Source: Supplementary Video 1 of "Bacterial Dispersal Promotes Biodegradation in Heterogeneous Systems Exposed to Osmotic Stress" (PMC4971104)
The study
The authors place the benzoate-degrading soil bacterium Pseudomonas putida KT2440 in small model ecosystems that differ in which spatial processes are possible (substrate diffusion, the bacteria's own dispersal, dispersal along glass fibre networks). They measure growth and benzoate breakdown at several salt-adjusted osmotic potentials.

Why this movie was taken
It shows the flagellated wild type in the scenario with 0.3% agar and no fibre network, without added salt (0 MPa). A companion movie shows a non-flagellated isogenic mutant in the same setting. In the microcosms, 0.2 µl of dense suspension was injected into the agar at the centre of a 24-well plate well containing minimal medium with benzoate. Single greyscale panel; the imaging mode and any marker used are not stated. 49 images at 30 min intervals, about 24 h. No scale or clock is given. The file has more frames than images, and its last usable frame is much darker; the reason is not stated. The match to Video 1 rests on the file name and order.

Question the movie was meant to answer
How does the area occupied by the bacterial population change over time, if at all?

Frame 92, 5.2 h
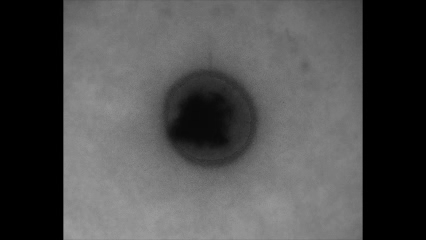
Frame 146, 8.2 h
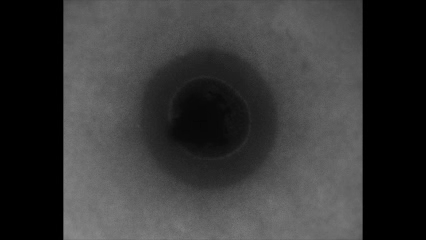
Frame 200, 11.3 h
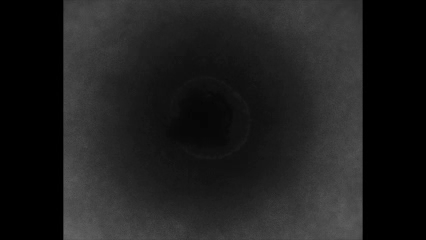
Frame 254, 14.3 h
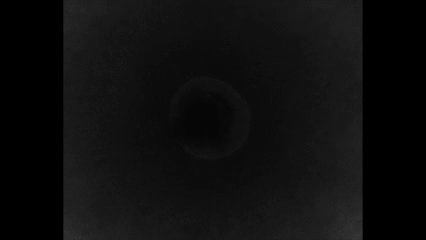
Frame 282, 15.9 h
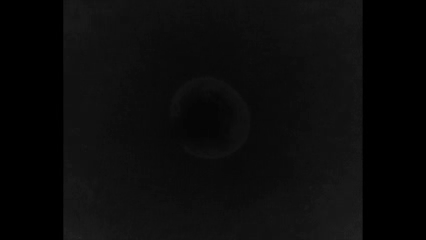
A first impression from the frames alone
The dense front switches from a sharp step to a broad gradient at about 9.6-10.2 h, while its advance speeds up. Seen: the band has a crisp, nearly circular edge through 9.6 h. By 10.2 h the edge is a wide gradient and the dark zone is clearly larger, with no matching change in the disc outline. Inference: this may be a change of mechanism. A travelling dense front may be overtaken by division of cells seeded earlier, so that a contour of equal density sweeps outward without individual cells moving that far (a phase wave). Alternatives are a front leaving a thin layer for the full gel depth, front cells swimming more freely, or contrast compression as the image darkens.

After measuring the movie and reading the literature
Sharp bacterial front gradually fades into growing haze
In one soft-agar well the sharp edge of a swimming bacterial population slowly sinks, between about 5 and 11 hours, into a haze that had already formed ahead of it and grows about as fast as cells in liquid, so the later outward sweep of darkness could be mostly growth in place, although this movie cannot exclude continued movement.

What this movie cannot show comes first. There is one wild-type well, no replicate, scale or depth, and density is not calibrated. I tried to separate cell division from continued swimming ahead of the front, and the fit was degenerate: weak movement with growth and strong movement with almost no growth matched equally well, while no movement at all matched worst.

The first reader saw a sharp front turn broad at 9.6-10.2 h while speeding up. In optical density both trends are real but smooth. The step shrinks almost linearly from 0.55 at 5 h to 0.17 at 10 h, keeping a width near 2 px, and its speed rises from 5.8 to 12.8 px/h. There is no break at 9.6 h, and the stills shown can straddle two image changes. Density contours diverge earlier. Darkening alone predicts a grey slope of 2.56 at 10 h against 1.36 measured, and the fixed disc rim stays visible. At equal density the rate of darkening still falls with radius, so a purely density-dependent optical error is not the cause.

The step sinks into a haze that covers the field within about 3 h. It is absent in the one non-flagellated movie, so it is probably swimmers; their identity is untested. Ahead of the front the haze rises at 0.22-0.24 per hour at 8-11.5 h, near the paper's 0.26 per hour in liquid. At the front the rate exceeds both in 8 of 8 sectors at 6-9 h, suggesting accumulation by movement. By 11.5 h only 0-2 of 8 sectors exceed 0.28 per hour. A growth-only forecast gives 0.54 of the contour movement from 5.5 h and 1.00 from 10 h.

Against full takeover: the front still slightly exceeds the haze at 11.5 h in 7-8 of 8 sectors, and with a larger non-growing background the late forecast falls to 0.81-0.88. The phase-wave idea is therefore partly supported: growth is sufficient for most late motion under some settings, but not shown to be its cause.

The source paper uses the videos only to argue that motility matters and treats growth as non-spatial; all figures and supplements lack front profiles. The nearest paper opened reports linear spreading of P. putida in 0.30% agar, so the acceleration is a contrast. The underlying physics is textbook. A test: photoconvert a ring of cells ahead of the front at 9 h and see whether they stay.

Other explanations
1. Continued swimming into the zone ahead. For: fits tolerate diffusion of 300-2000 px2/h; zero diffusion fits worst. Against: growth at the liquid rate suffices for most contour motion under several settings. Likely present in part; dominant after 10 h, 0.35.
2. Display compression. Predicts grey slope 2.56 at 10 h, measured 1.36. As cause of the fading 0.07.
3. Optical nonlinearity that depends only on OD. Against: at the same OD 1.2 the rate falls from 0.40/h (r=60 px) to 0.24 (r=140), and at OD 1.5 from 0.31-0.34 to 0.25, across 9 radii. For: at OD 2.2 all 9 radii give 0.14-0.15, as saturation (or crowding) would. As cause of fading 0.07; it may set the slow rise behind.
4. Focus loss. Disc rim stays visible at the same radius, contrast 0.14 to 0.25 over 9-12 h. 0.03.
5. Front filling or tilting in gel depth. Figure 1 draws a needle track through the depth; the movie has no depth. Contributor 0.2.
6. Faster swimming at the front. For: speed rises from 5.8 px/h before takeover. Against: growth rate over front log-slope gives 11.9 px/h at 10 h against 12.8 observed. Contributor 0.2.
7. Oxygen or benzoate depletion behind the front. For: slower rise behind, 0.10-0.18/h. Not tested; contributor 0.25.
8. Lamp or plate fogging. Companion far field 189-194 grey for 24 h, main falls 198 to 10; but one other well does not exclude fogging of this one. 0.05.

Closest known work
PMC9765564 (opened, passages), nearest: P. putida injected in 0.25 and 0.30% agar spreads with linearly increasing radius, explained by an interplay of reproduction and motility. Same: species, gel, injection. Different: linear, no density contours or fading step in passages read. Left as new: an accelerating front that loses its step into a pre-existing haze, in one well.
PMC5025637 (opened, passages): KT2440 in 0.3% agar, thresholded area and a compression-wave model; no density profile over time in passages read.
Not opened, abstract openings only: PMC12205082 (single-cell swimming in agar), PMC5486835 (benzoate growth 0.26-0.27/h), PMC12919227 (fronts slowing in non-motile aggregates).
Established knowledge, not checked in a paper: growth on a shallow pre-existing gradient moves a contour at growth rate divided by log-slope. Ten searches returned no direct match, but open-access word search is a weak negative.

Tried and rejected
Abrupt switch. Display compression and focus as cause; OD-only nonlinearity as cause. Withdrawn from my first draft: the early 'pulse' of 0.97/h at 1.5 h is inflated because OD is near zero there; the OD difference shows a broad spread instead. Also withdrawn: 'equal rates at 12 h', as the per-sector repeat had 0 sectors measurable ahead. Early diffusion fit (best at the edge of the tested range, 2000 px2/h and 0.4/h, rms 0.0176) gives no usable constant. Late diffusion/growth fit is degenerate. Steepest-slope tracking with offset 5 jumps to r=53 at 10.5 h, so those growth-only ratios (1.39-2.08) were discarded; step fits from 11 h are unstable. Speeds in pixels, no scale.

